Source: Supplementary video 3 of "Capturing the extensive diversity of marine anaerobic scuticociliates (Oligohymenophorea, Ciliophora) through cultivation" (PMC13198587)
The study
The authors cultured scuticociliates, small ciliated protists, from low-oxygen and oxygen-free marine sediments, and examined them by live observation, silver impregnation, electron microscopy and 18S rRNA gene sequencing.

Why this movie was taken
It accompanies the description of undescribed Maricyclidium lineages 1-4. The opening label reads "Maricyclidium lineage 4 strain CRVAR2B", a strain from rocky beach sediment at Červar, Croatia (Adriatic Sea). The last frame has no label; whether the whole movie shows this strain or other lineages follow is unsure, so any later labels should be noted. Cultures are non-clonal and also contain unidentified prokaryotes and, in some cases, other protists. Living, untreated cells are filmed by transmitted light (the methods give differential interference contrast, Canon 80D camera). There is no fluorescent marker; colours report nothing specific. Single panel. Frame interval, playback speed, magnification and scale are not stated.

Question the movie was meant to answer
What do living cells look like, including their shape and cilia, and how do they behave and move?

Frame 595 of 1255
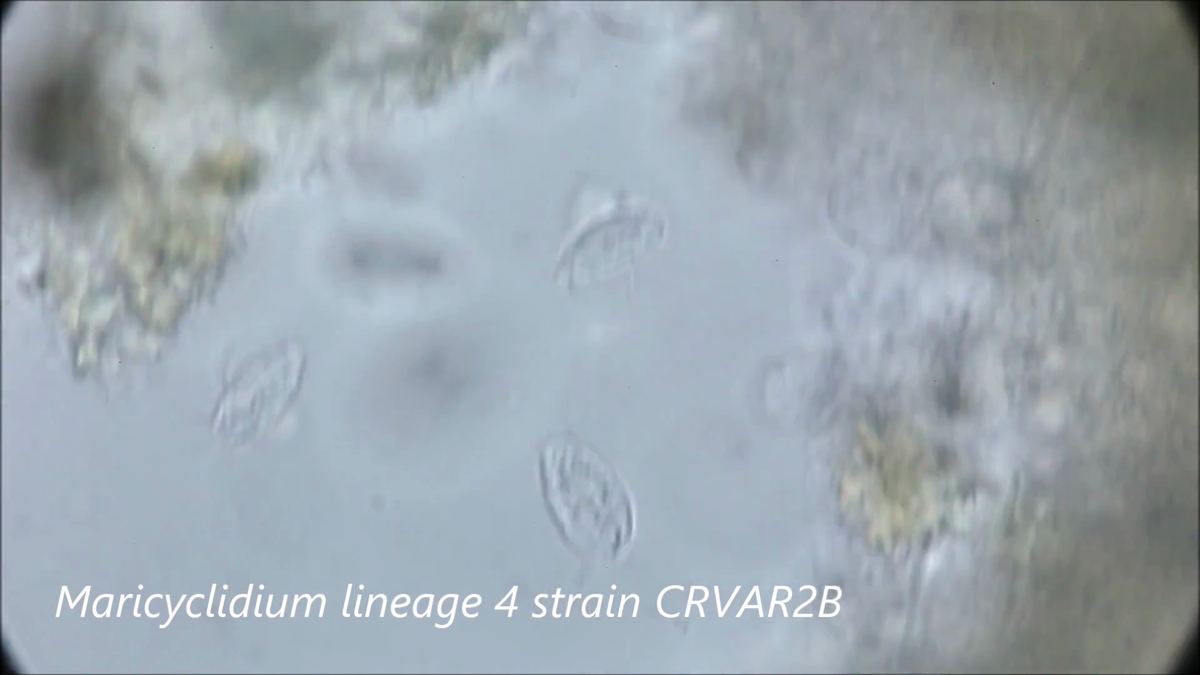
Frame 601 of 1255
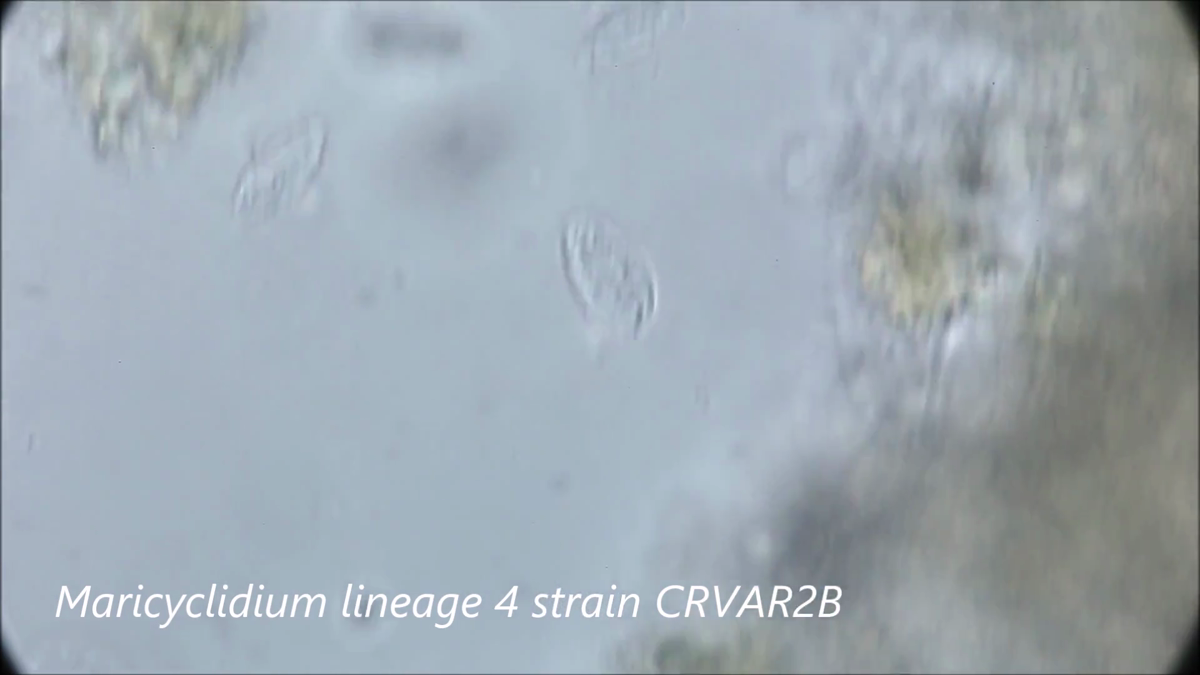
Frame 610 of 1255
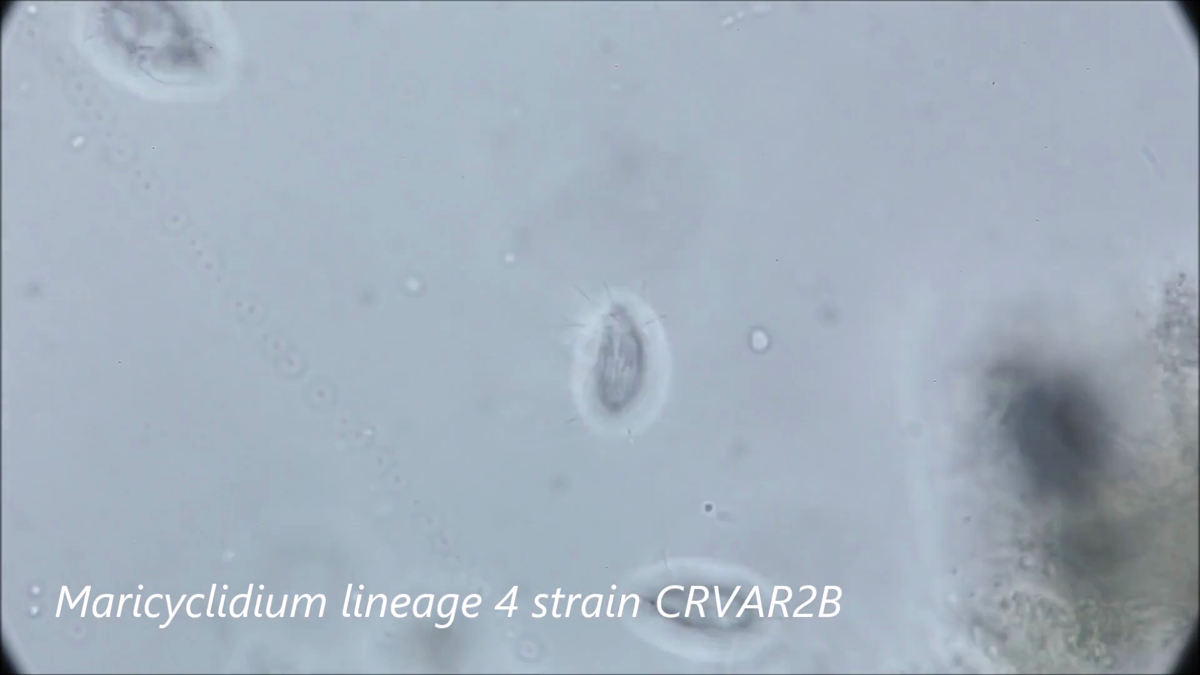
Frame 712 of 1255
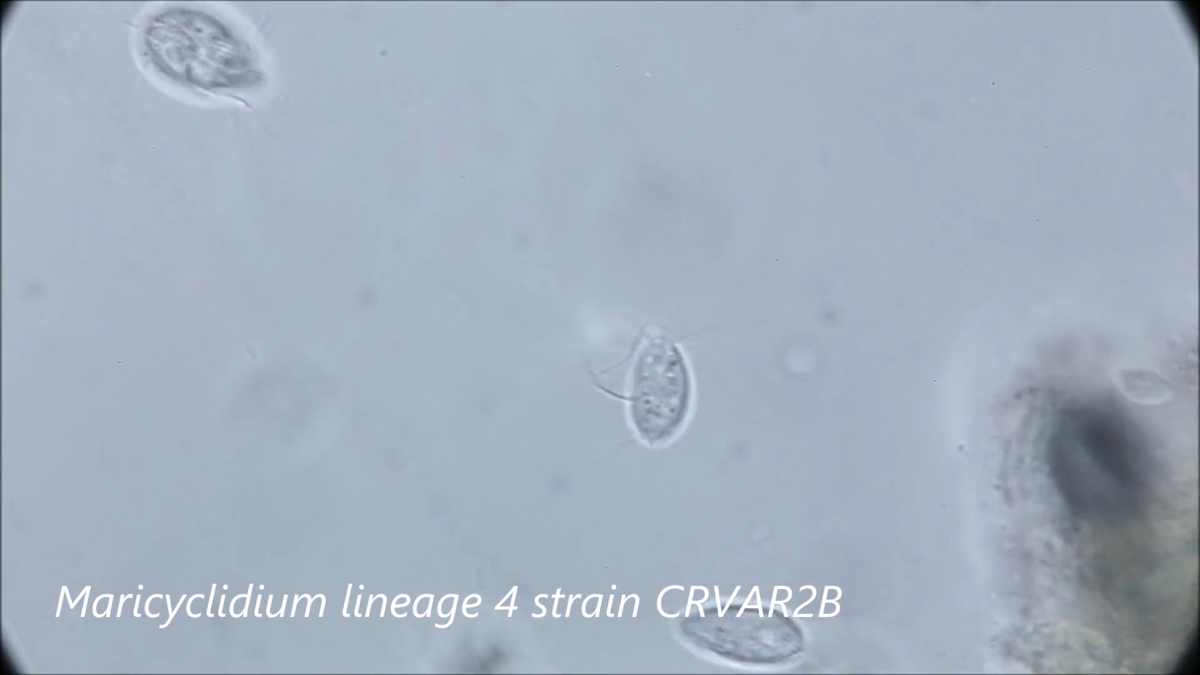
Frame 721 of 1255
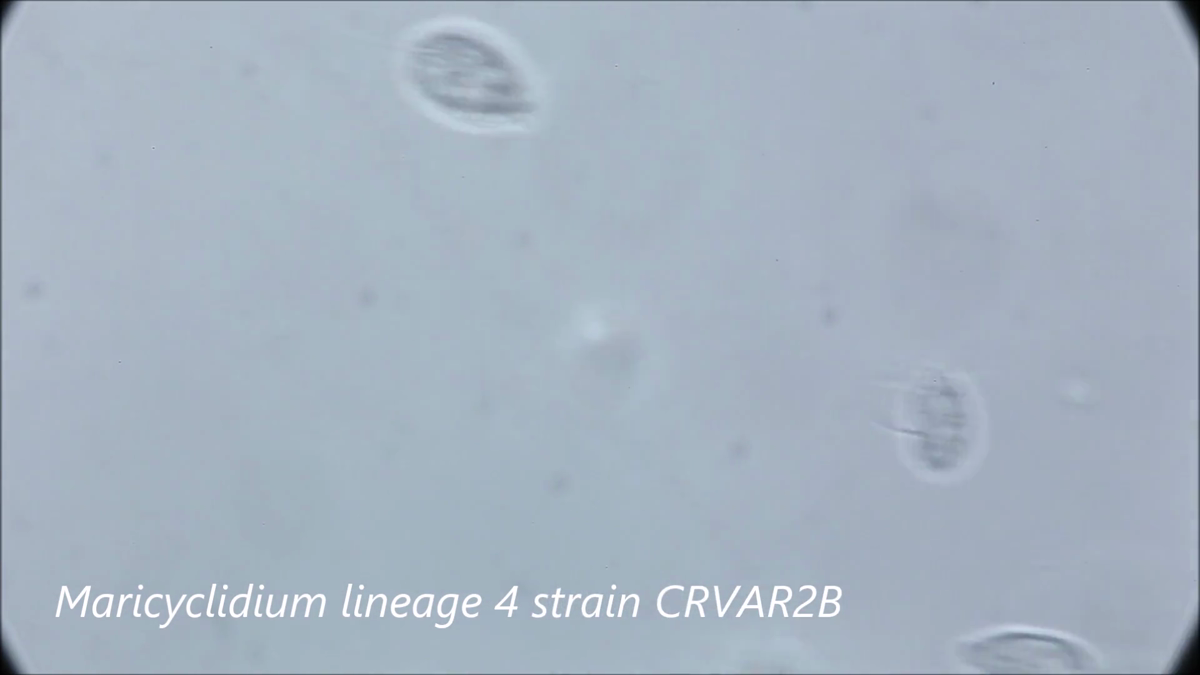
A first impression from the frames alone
One cell holds its paroral membrane almost rigid while another in the same frames beats its own. Seen: the central cell keeps a dark curved membrane edge projecting from its flank, even as the field is moved, while the broad cell's membrane alternates between bowed and drawn in. Focus or jitter cannot account for a difference within the same frames. Inference: two feeding modes, a reversible rest state, an impaired cell or a different ciliate in this non-clonal culture.

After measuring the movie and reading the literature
One ciliate's feeding sail stays still, neighbours' move
In one culture of a tiny oxygen-avoiding ciliate, one of four measured resting cells kept its sail of mouth cilia almost still while a neighbour in the same video frames moved its own, but the two were seen from different sides and the cause is untested.

The tests that would settle the meaning cannot be run on this file: full-rate footage, cells in matched view, one cell followed through a switch, and prey uptake. What follows is an observation on four cells, with its cause untested.

Maricyclidium is a small anaerobic ciliate with a row of long cilia beside its mouth, the paroral membrane, which can spread like a sail. The first reader reported one cell holding this sail nearly rigid while a broad neighbour moved its own. That is confirmed. With each cell registered on its own body, the central rim wanders by 0.3-0.7 px, and its sail correlates 0.96 between samples and 0.94 six samples later. The outline returns after a stage move, up to frame 748. In the same frames the broad cell alternates between a row of dots and a bowed line, at correlation 0.59 with its body at 0.97. Drift or focus cannot do this to one cell only. Of four cells scored, 1 was still and 3 moved.

Some measurements weaken the contrast. Unfiltered, over all pairs, the central sail and broad mouth differ little (0.92 and 0.89). The filtered window starts at 649, after the focus change. The still sail has small internal movement.

The pair is also seen from different sides. A left-right sway is nearly hidden in side view, as in the central cell, and obvious face-on. One side-on cell in another field gives a partial control: its sail moves more than the central one (0.84 falling to 0.66) at similar contrast and body stability. An earlier stretch of that cell is contaminated by focus. So angle alone probably does not explain the stillness, but this rests on one still and one moving side-on cell.

My preferred reading is a resting cell with its sail held stiff and neighbours whose sails sway. "Two feeding modes" and "reversible rest state" are not shown: no cell switched and feeding was not measured. An unhealthy cell, another species or strobing is less likely but not excluded.

The paper says the paroral cilia form a velum at rest in M. commune and that the lineages vary little. Figs 4 and 5 and the supplement text searched show static structure only. In the two other movies no sail could be followed. No paper comparing still and moving sails turned up, but classical filter-feeding work lies outside that search. This is a real, minor detail resting on one still cell.

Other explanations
1. Viewing angle as main cause (about 27%). A left-right sway runs along the optical axis in side view and across the image face-on. The two face-on cells flicker; the still cell is side-on. Against: 1 side-on cell (529-589) moves more than the central one, with lag-1 change 3.44 against 1.95 grey levels at similar sail contrast (6.1, 7.1) and similar body change (2.37, 2.21). That is one cell, in another field and focal plane, so angle is not excluded.
2. Impaired or compressed cell (about 12%). One cell only. Against: intact outline, shifting granules and inner line. Not excluded.
3. Different ciliate (about 4%). The broad cell is plumper (about 130 x 85 px against 130 x 60 by eye); the paper gives length:width 1.7-2.6, so it sits at or below the low end. The culture is non-clonal. View also changes apparent width.
4. Strobing (about 2%). A beat locked to three source frames would look still, and would have to stay locked over the 21 samples of 649-709. Full-rate frames are not available.
5. Focus, drift or repeated frames as the whole cause: rejected. Bodies were registered, the broad cell changes in the same frames, and no successive sampled frames are identical.

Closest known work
Nearest: PMC13198587 (source, opened): a spread velum at rest in M. commune. What is left as new: one lineage 4 cell with a still velum beside one that moves.
PMC10077198 (four Pleuronema species, opened by keyword): passages returned describe somatic cilia at rest and swimming, not paroral motion.
PMC12366787 (hypolimnetic scuticociliates, opened by keyword): paroral membrane and bacterivory, no membrane movement.
PMC10304819 (Pleuronema): seen in search only, not opened.
From memory, untested: Fenchel's work treats the paroral of Cyclidium and Pleuronema as a spread, largely stationary filter. If so, the still sail is the textbook state.

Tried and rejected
Unfiltered all-pair correlation and change divided by the SD of the mean image were replaced by high-passed correlation with contrast-normalised change; the replaced results are reported above because they weaken the contrast. The third cell of the second field lies under the label. The broad cell at 1210-1255 is in another focal plane. Principal components gave no clean cycle. A field-1 cell at 103-148 changes with focus and was not scored. No beat frequency is given: frame rate and full-rate frames are missing.

